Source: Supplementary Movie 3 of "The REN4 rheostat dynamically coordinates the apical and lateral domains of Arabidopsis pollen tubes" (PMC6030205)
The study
Pollen tubes are single cells that elongate at one end. The authors study how the plasma membrane at the tip (apical), along the sides (lateral) and in the collar between them is organised during growth, and ask what the WD40-repeat protein REN4, the GTPase ROP1 and clathrin-mediated endocytosis do in this.

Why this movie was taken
It follows REN4 and a clathrin marker together in one living Arabidopsis pollen tube expressing both. Left panel, CLC1-GFP (green): clathrin light chain 1, a subunit of the clathrin coat used in endocytosis. Middle panel, REN4-RFP (red): tagged REN4. Right panel: merge, where overlap looks yellow. All three panels show the same tube, tip upward. Fluorescence confocal time-lapse, 250 frames in 250 s (about 1 s apart); the printed clock (min:sec) runs from 00:00 to 04:09. The file repeats frames. Any arrows were added by the authors. No drug treatment is stated. Scale bar 5 µm.

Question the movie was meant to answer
Where are CLC1-GFP and REN4-RFP in the tip region, and how do their positions and intensities change, relative to each other and to tube growth, over time?

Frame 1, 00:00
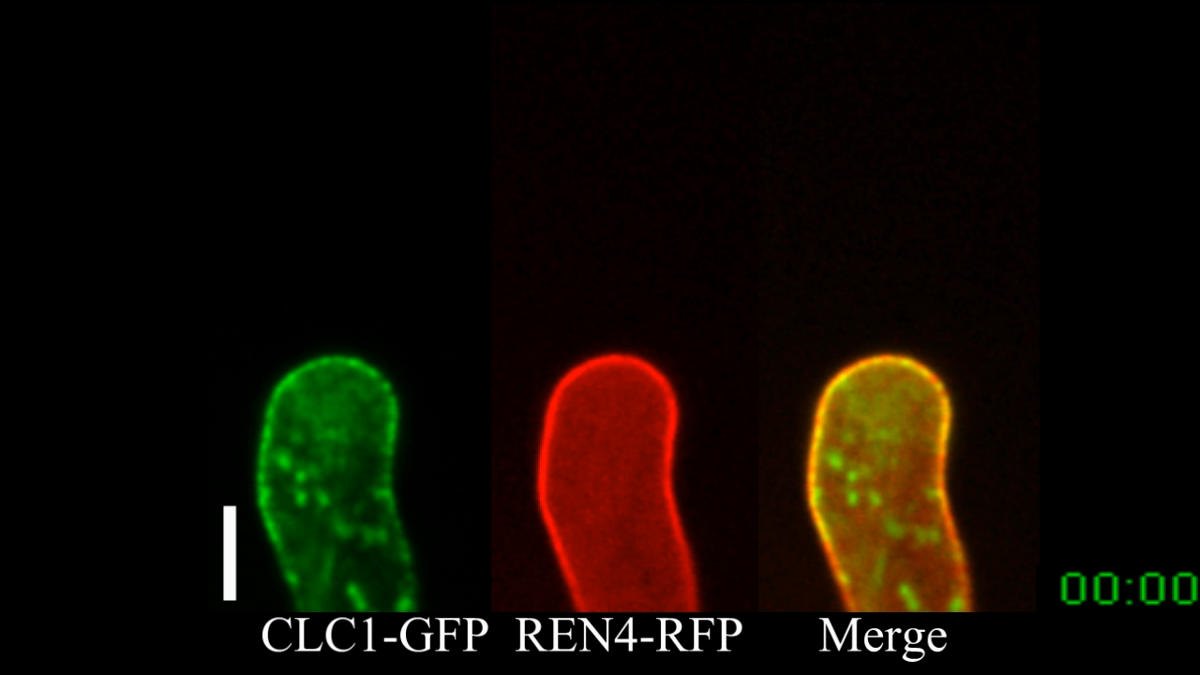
A pollen tube elongates by secreting membrane and wall material at its apex. In pollen tubes generally, exocytosis there delivers more membrane than expansion needs, so clathrin coats retrieve the excess, along with misplaced proteins. Active ROP1 marks the apical membrane and promotes this exocytosis; it also reinforces its own activation, so something must limit its spread. The experiment asks whether REN4 sits where clathrin acts, as expected if it helps endocytosis clear ROP1 from the membrane, and whether the two shift together as the tip grows. Co-localisation alone cannot show that REN4 recruits clathrin.

At the start, both proteins occupy the plasma membrane around the dome and down the flanks, overlapping along much of the merged outline. REN4-RFP forms a nearly continuous rim above an even cytosolic pool, so the protein probably divides between membrane-bound and soluble forms. CLC1-GFP is more granular at the membrane, consistent with coat assembly at discrete sites. Clathrin also fills the apical cytoplasm diffusely and marks bright bodies farther back that lack matching REN4; these are probably trans-Golgi network/early endosomes, where clathrin also works. REN4 therefore seems to share clathrin's membrane location but not its internal one. Whether this tube is growing cannot be judged yet.

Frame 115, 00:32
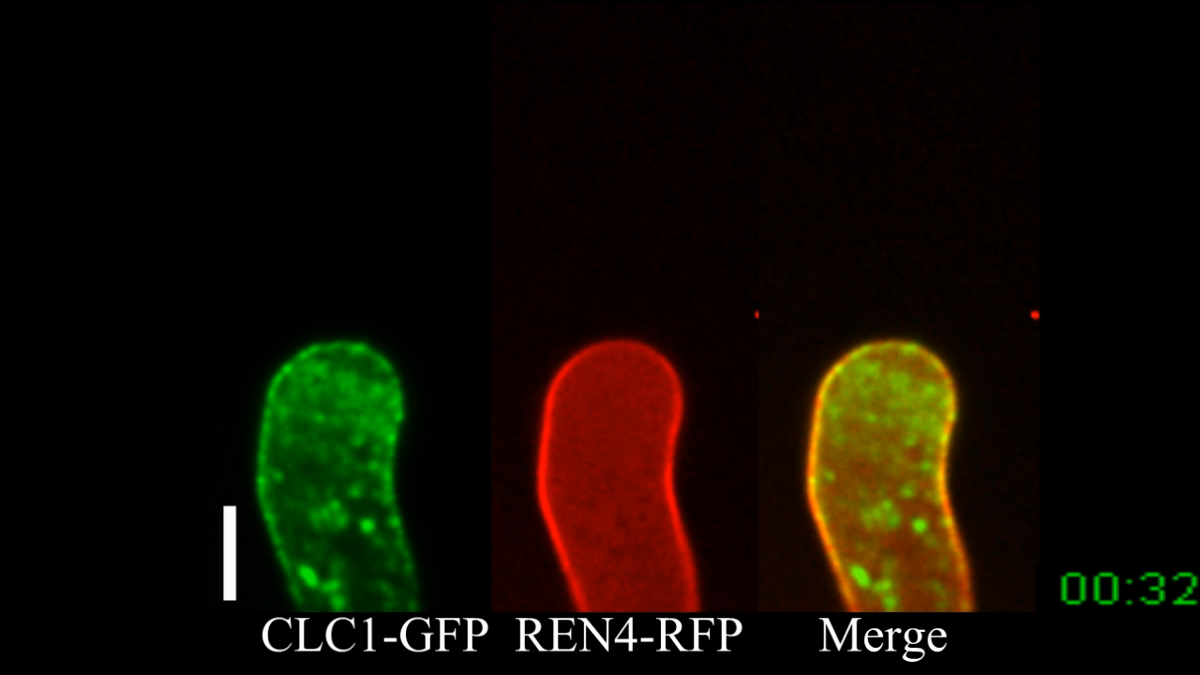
The tube grows slowly and then nearly stops: its dome advances about 0.7 µm in the first 25 s (roughly 1.7 µm/min) and then barely moves, while the bend behind it stays in place, so expansion is confined to the tip.

REN4 leaves the apical membrane as the tip stalls. The rim over the dome dips at about 00:15, partly recovers by 00:21, then fades from about 00:24 until it only slightly exceeds the cytosol, while the flanks remain bright. That regional loss argues against simple bleaching. Dilution by membrane expansion fits poorly too, because the tip is hardly advancing, although secretion balanced by retrieval could still replace the membrane. Cytosolic REN4 rises by almost a tenth over the same seconds and no REN4-bearing vesicles appear, so release into the cytosol seems more likely. If REN4 restrains ROP1, its loss could favour apical exocytosis, but ROP1 is not imaged here.

CLC1 retains puncta on the dome, although its apical rim becomes patchier, so clathrin has not cleared as plainly as REN4. Clathrin in the apical cytoplasm is also clumpier by the end, while the larger bodies behind keep rearranging, probably carried by cytoplasmic streaming.

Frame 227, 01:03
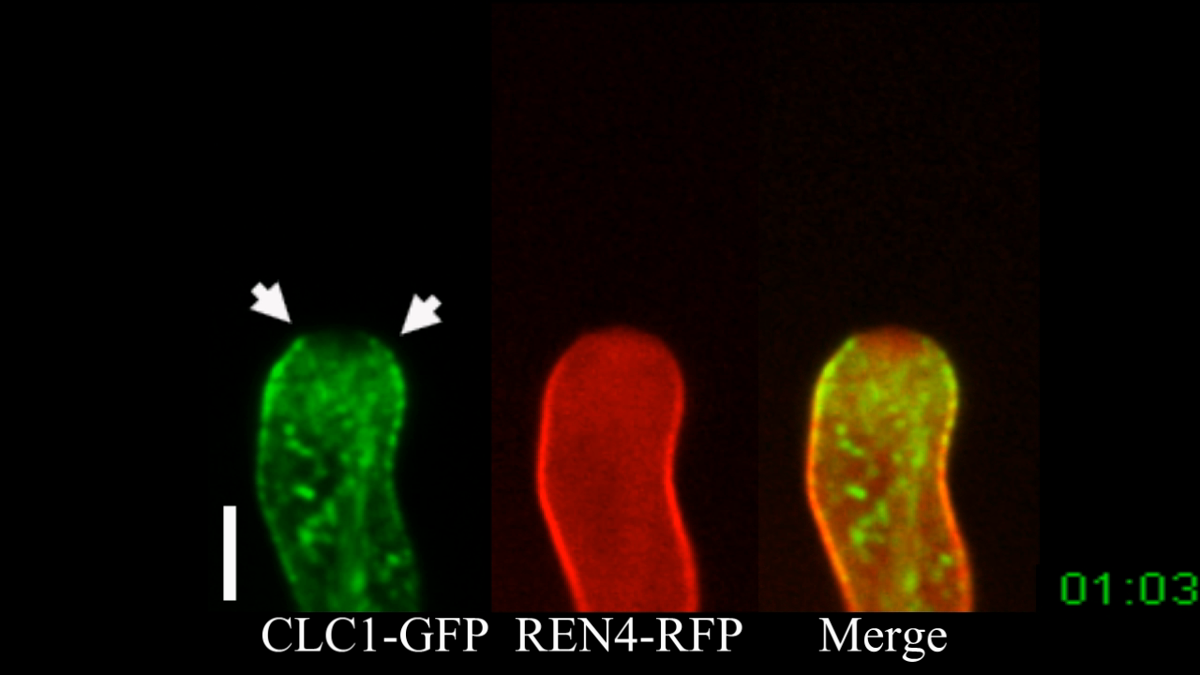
The tube now clears clathrin from its apex too, lagging REN4, whose apical rim has sunk to the cytosolic level by about 00:40. From about 00:45 a gap opens in the CLC1 rim at the pole, and it widens to roughly 4 µm as puncta remain on the shoulders, the collar between apex and flanks. The tip stays almost still until about 00:55 and then advances about 0.5 µm by 01:03, so clathrin loss begins about 10 s before growth visibly quickens. Probably a burst of exocytosis is inserting fresh, coat-free membrane faster than coats assemble there, though reduced coat recruitment would look similar.

The two proteins do not retreat equally: the shoulders gain CLC1 while they lose membrane REN4, which is brightest farther back on the flanks. Cytosolic REN4 keeps rising as its rim shrinks, which again fits release from the membrane. The new cap contains cytosolic REN4 but little CLC1, so clathrin is depleted beneath the membrane as well. Behind, clathrin bodies have moved forward near the flank and a central streak has formed, consistent with the reverse-fountain streaming known in pollen tubes.

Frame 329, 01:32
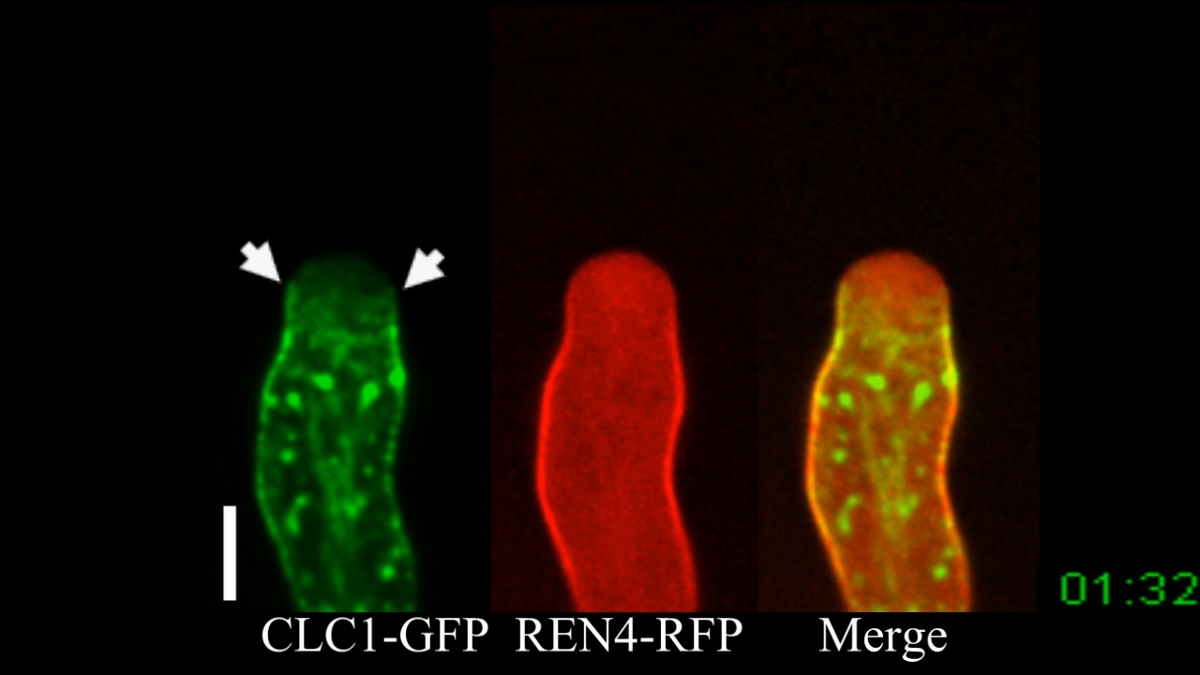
The tube has switched to rapid growth: its tip advances about 4 µm in 29 s (roughly 8 µm/min), at a nearly steady pace and several times faster than before. REN4 thinned at the apex first, then clathrin, then growth sped up, which fits the burst of exocytosis suggested earlier, though secretion itself is not imaged. Wall yielding is restricted to the cleared cap: the old shoulders hold their shape while a narrower cylinder (about 6 µm wide, versus nearly 8 µm) emerges between them.

The CLC1-poor pole persists and travels with the tip, so the collar is continually rebuilt. Membrane left behind on the new flanks gains both proteins, with CLC1 relatively stronger near the collar and REN4 strengthening farther back. REN4 could be joining membrane where clathrin already works, rather than arriving first.

Cytosolic REN4 fills the new cap, whereas large clathrin bodies move into the former apex but stop behind the cap, as expected of the organelle-poor clear zone in growing pollen tubes.

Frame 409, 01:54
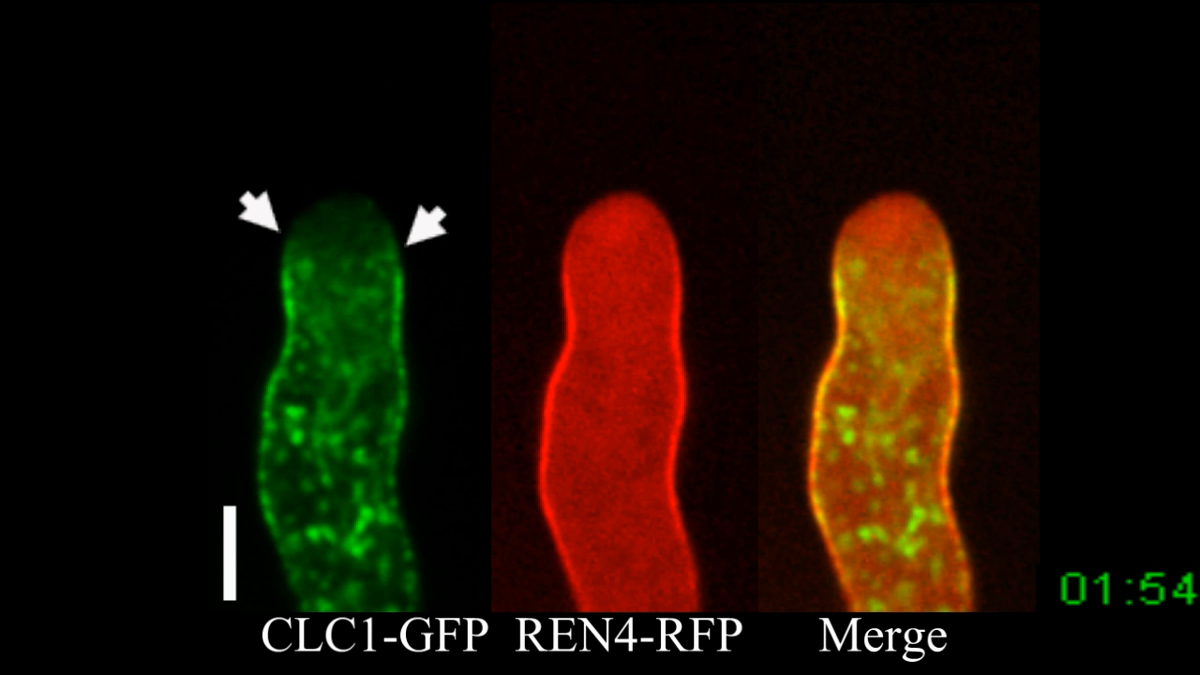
The tube keeps growing fast, advancing about 3 µm in 22 s (roughly 8 µm/min), so its polarity pattern now persists as a steady state in a moving cell. The pole stays poor in membrane CLC1 and REN4, while both reappear on the flanks behind it. Positions that lay within the apical dome at 01:32 are now sidewall: CLC1 has returned there about 20 s after the pole passed, and REN4 follows several seconds later. CLC1 again dominates near the collar, and REN4 strengthens into a continuous line along the neck. Such rebuilding probably needs continual recruitment from the cytosol, balanced by dilution with secreted membrane at the pole.

Clathrin clumps briefly push toward the pole around 01:39, then withdraw, leaving a cap about 3 µm deep that is filled with cytosolic REN4. Growth does not visibly slow, so this incursion is probably streaming rather than renewed apical endocytosis. The large clathrin bodies have given way to smaller, scattered ones, with clusters farther back, though movement through the optical section could contribute.

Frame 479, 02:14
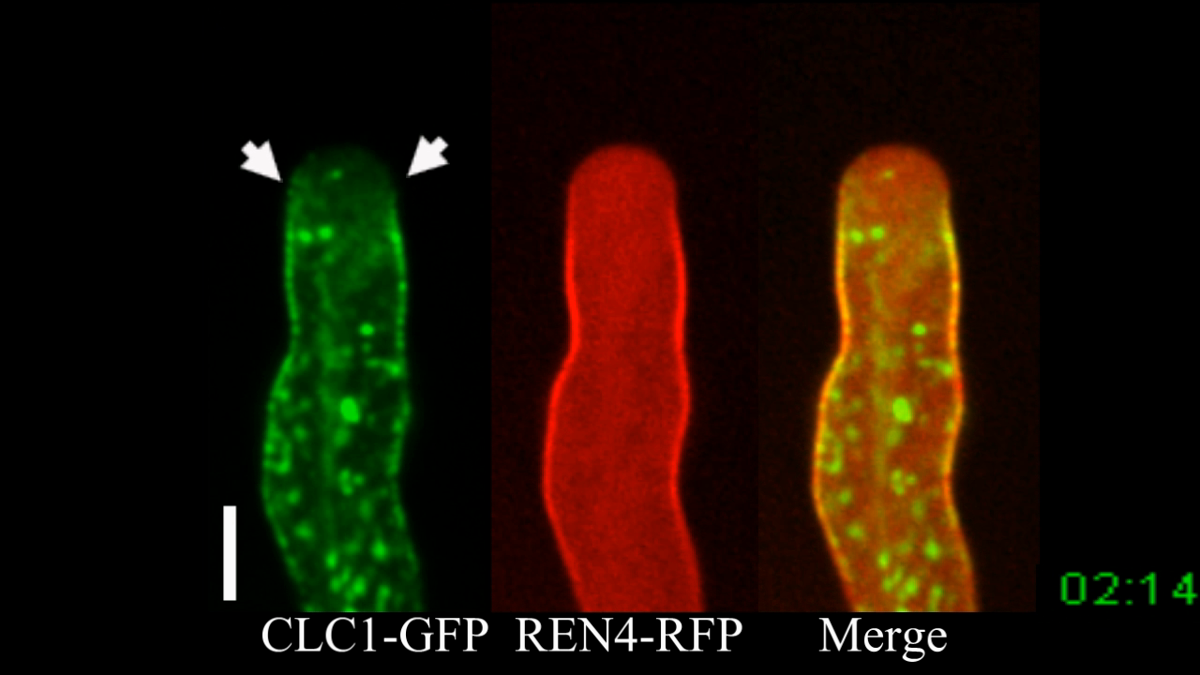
The tube keeps extending, adding a little under 3 µm in 20 s (roughly 8 to 9 µm/min) with no visible pause, and its membrane domains are rebuilt at the same pace. Along the flanks CLC1 puncta begin about 2 µm behind the pole and reach full strength by about 5 µm; REN4 begins about 1 µm farther back and is still strengthening at 7 µm. Flanks level with the 01:54 tip therefore already carry CLC1, but REN4 is only starting there. At this growth rate the offset amounts to roughly 5 s or more, so clathrin seems to occupy the membrane before REN4 joins it.

From about 02:11 to 02:14 a few clathrin spots enter the cap, one of them close to the pole; the cap had stayed nearly clear until then. REN4 makes no matching move toward the apex and growth does not slow, so this is more likely a compartment carried in by streaming than a change in the apical membrane domain.

Large clathrin bodies are again visible near the neck. One appears to edge forward until 02:10, then drop back about 2 µm, while smaller bodies enter the neck. Streaming and movement through the optical section explain this better than loss and re-formation of the compartments.

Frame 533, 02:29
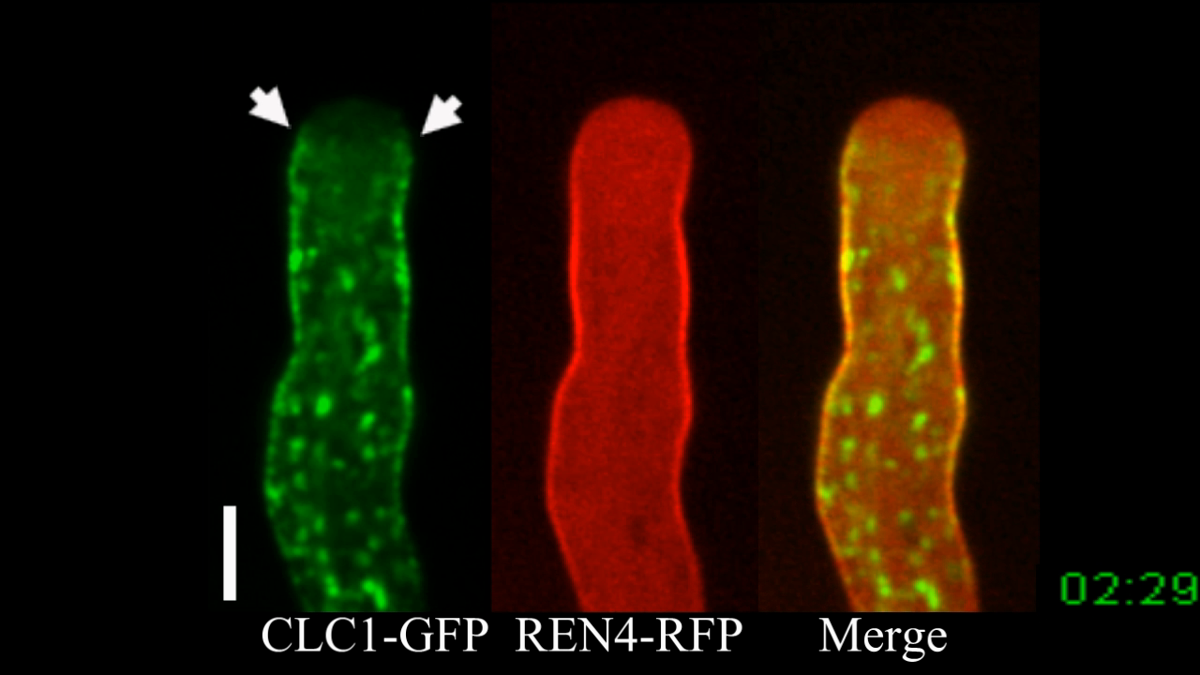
The tube grows faster still, adding nearly 3 µm in 15 s (roughly 10 to 12 µm/min, the quickest stretch so far), and its apex stays poor in clathrin. The spots that had entered the cap disappear within a few seconds, leaving the front 2 to 3 µm dim for CLC1 but filled with cytosolic REN4, which supports reading them as passing compartments.

The dome broadens slightly, to about 6.5 µm against about 6 µm behind it, so wall yielding probably now extends a little farther onto the shoulders.

Membrane level with the 02:14 pole already carries CLC1 puncta but only weak REN4, whose continuous line strengthens farther back. That supports clathrin preceding REN4 as membrane passes from collar to flank.

A pair of bright clathrin bodies moves rearward and breaks up by about 02:17; another then appears near one flank, edges forward and vanishes near the collar, consistent with streaming or loss from the optical section.

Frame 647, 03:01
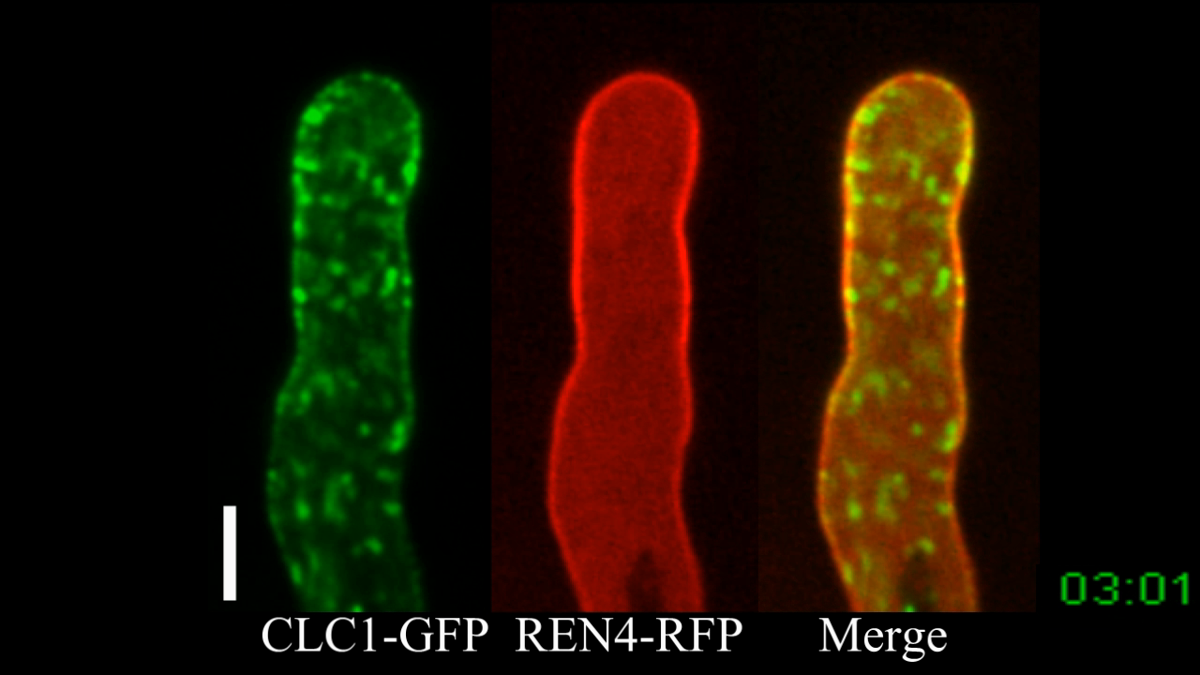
The tube stops growing, and REN4 comes back to its apical membrane in pulses. The tip advances about 1.5 µm more, then halts at about 02:38, only seconds after its fastest growth.

Sparse, faint CLC1 dots appear on the dome by about 02:34, while the tip still advances, and REN4 is by then creeping over one shoulder. REN4 first brightens across the pole at about 02:38. Its rim then rises and falls with crests near 02:43, 02:48 and 02:54, and the 03:01 frame catches the next; between crests it sinks nearly to the cytosolic level. The interval lengthens from about 5 to 8 s. CLC1 fills in more steadily, regaining about half its polar signal only near 02:58. Its first dots therefore precede arrest, but REN4 spans the pole before clathrin does. Coats removing active ROP1 could help cause the arrest, but neither secretion nor ROP1 is imaged.

REN4 must bind and leave this stationary membrane within seconds, so growth-driven dilution cannot explain the pulses; CLC1 has no clear matching rhythm, so focus is an unlikely cause. In other work, Arabidopsis tubes that arrest show calcium spikes at the tip that begin fast and slow down (PMC5853864), so REN4 is probably following calcium or ROP1 activity. Cytosolic REN4 dims overall, suggesting a net shift to the membrane, although bleaching may contribute. From about 02:50 large clathrin bodies advance into the former clear zone, so that zone collapses after growth stops.

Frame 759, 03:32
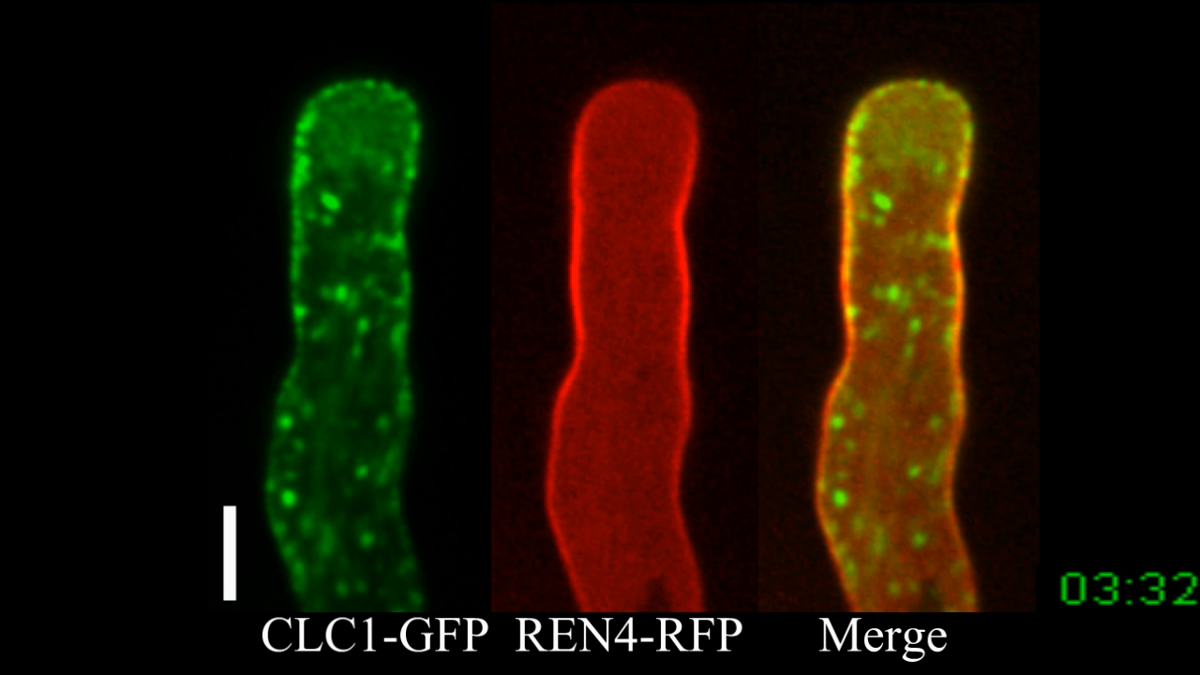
The tube stays arrested while REN4 keeps pulsing over its apex. The rim crests near 03:02, 03:10, 03:19 and, weakly, 03:27, about 8 s apart, and sinks nearly to the cytosolic level in between; each pulse reaches the flanks about 1 s after the pole. The faint rim at 03:32 is a trough of this rhythm, but the last crest is also lower than the earlier ones, so the pulses are dying down. CLC1 puncta persist and become denser across the dome without a clear matching rhythm, so REN4 binding cycles on membrane where clathrin remains.

In a companion tube of the same study, apical REN4 pulsed during slow growth together with CRIB4-GFP, a reporter of active ROP1. Here too REN4 is probably binding and releasing as ROP1 activity rises and falls, though ROP1 is not imaged.

The tip does not advance; its dome flattens and drops back about 0.3 µm while the bend behind stays put, so the pulses need no net growth.

Large clathrin bodies withdraw from the apex, with a few still inside at 03:27. By 03:32 a diffuse CLC1 pool fills roughly the front 4 µm, probably unresolved small vesicles and soluble clathrin. This cap excludes large bodies but, unlike the fast-growth cap, is clathrin-rich.

